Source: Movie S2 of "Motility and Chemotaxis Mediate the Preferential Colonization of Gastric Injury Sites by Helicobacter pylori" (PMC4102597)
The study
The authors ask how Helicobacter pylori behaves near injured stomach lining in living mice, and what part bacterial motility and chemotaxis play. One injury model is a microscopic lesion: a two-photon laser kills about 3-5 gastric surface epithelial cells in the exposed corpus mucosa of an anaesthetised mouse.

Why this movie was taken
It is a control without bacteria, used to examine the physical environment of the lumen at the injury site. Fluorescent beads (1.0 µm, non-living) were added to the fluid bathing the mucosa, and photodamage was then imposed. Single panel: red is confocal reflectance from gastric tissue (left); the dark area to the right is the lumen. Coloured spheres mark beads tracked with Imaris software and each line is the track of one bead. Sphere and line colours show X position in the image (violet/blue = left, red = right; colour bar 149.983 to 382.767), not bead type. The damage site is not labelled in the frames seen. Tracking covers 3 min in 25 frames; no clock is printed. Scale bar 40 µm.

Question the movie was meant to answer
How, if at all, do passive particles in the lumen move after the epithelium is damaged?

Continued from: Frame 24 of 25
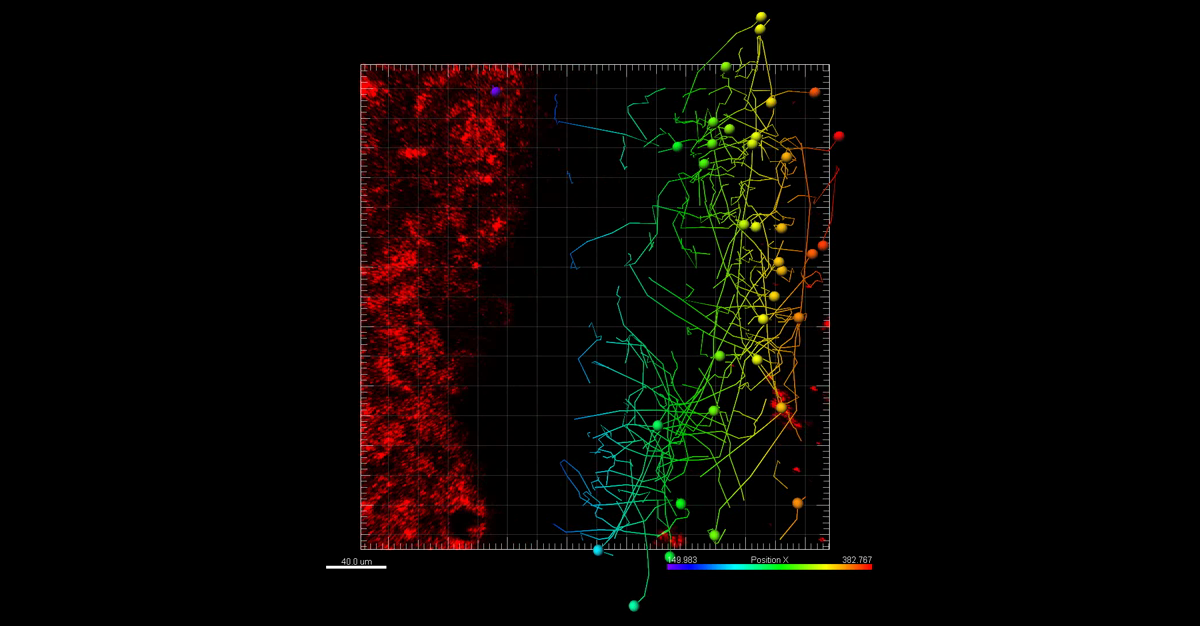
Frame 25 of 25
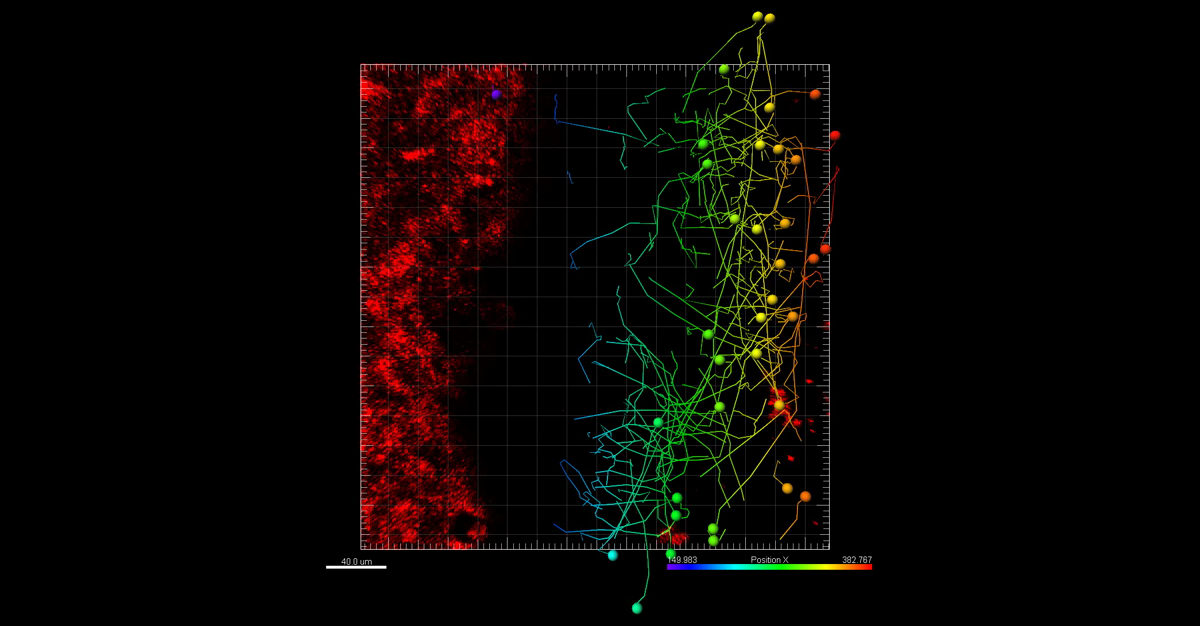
The outward flow has mostly faded, leaving the lumen close to rest now that the field is back in place. The pit shifts by only about 2 µm, and most matched beads move less than about 6 µm in mixed directions, some slightly inward and some outward. The deep reflecting fragment shifts about 2 µm. Residual fluid motion, or small shifts of the tissue, would be enough to explain this. A few beads drop out or are newly tracked, which does not show movement toward tissue. The bead over the upper mucosa again slips about 2 µm with it, as expected if mucus holds it.

The candidate lesion remains recessed, with a faint reflecting patch in it that could be remaining cells, debris or out-of-focus tissue. Repair is not evident, nor expected yet: in gastric organoids, closure over a few killed cells takes about 15–20 min (PMC7061093), far longer than this recording. The nearest tracked lumen beads lie more than 100 µm away.

Overall, passive particles were displaced outward and did not collect at the candidate wound. Bacteria gathering there would probably have to swim against such flow while it lasts, although its source remains unproven.

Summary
The corpus surface epithelium borders a lumen where secreted mucus normally separates cells from acid. The 1 µm beads cannot swim, so they report fluid or gel movement.

During the first 25 s or so, near-surface beads drifted locally, partly with deforming tissue. At about 36 s a cell-sized reflecting body appeared outside an already dim band of mucosa; by about 45 s the band had darkened, its edge was drawing back and facing beads began to spread. This is a candidate lesion. By about 65 s, beads fanned outward, some at roughly 1.5 µm/s, and the edge lay about 30–45 µm back at its deepest. The altered edge spans about 100 µm, more than 3–5 cells would, so tilt or defocus probably contributes. Escaping interstitial fluid, mucus discharge or tissue deformation could drive the flow. The push slowed near the site by 90 s, while pit-side beads were still moving outward at 95 s.

At about 100 s the tissue and most of the lumen jumped 40 µm together, probably because the imaging field was repositioned. Outflow then continued until about 145 s. A second 40 µm jump, along the other axis, came and reversed within one scan near 160 s, recording one pit twice. Motion was slight by the end. Repair was not evident, but in gastric organoids it takes 15–20 min (PMC7061093), so this recording is too short to judge it.

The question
The movie answers this partly. Passive beads do move during the recording, mainly away from the mucosa, and none accumulate at the candidate lesion. Frames 7–14 show the outward spread and clearing most clearly: tracked beads within about 100 µm of the site fall from about ten to none. Frames 18–21 show further outflow near a comparatively stable mucosa, and frame 25 shows the site still bead-free, with the nearest tracked lumen beads over 100 µm away.

The direction is not universal: some deep beads drift inward. The lesion and its timing are unmarked, and there is no undamaged comparison, so damage cannot be shown to cause the flow. Whole-field jumps (frames 15 and 23) lengthen or break tracks, and beads leaving the optical section may exaggerate clearing.

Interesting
1. Outflow also appears beside the pit, away from the candidate lesion (frames 14–21), with little or no matching tissue movement. Gland or pit secretion may contribute to it. Confidence in the motion is moderate, in the source low. Tracking beads in undamaged mucosa, with secretion stimulated or inhibited and a leakage dye in the blood, would separate secretion from leakage.

2. Beads beside or over the upper mucosa move with it (about 20 µm together before the first jump) while lumen beads drift independently, so adherent mucus may shield particles from flow. Confidence is moderate, because few beads were followed, depth is uncertain and a bead could be stuck to the epithelium itself. Labelled mucus, bead microrheology and mucolytic treatment would test this.

3. The clearest outflow, roughly 1–2 µm/s, is slower than swimming *H. pylori*: many cells in this paper's chamber movie (Movie S1) move at roughly 10–20 µm/s, and another strain averaged about 4–5 µm/s in broth and pig mucin (PMC6018794). Such flow could clear non-motile particles yet permit directed swimmers. Confidence is moderate for the rates and low for the consequence, since some human mucins left that strain immotile (PMC6018794). Co-tracking beads with wild-type, non-motile and non-chemotactic bacteria at marked lesions would test it.

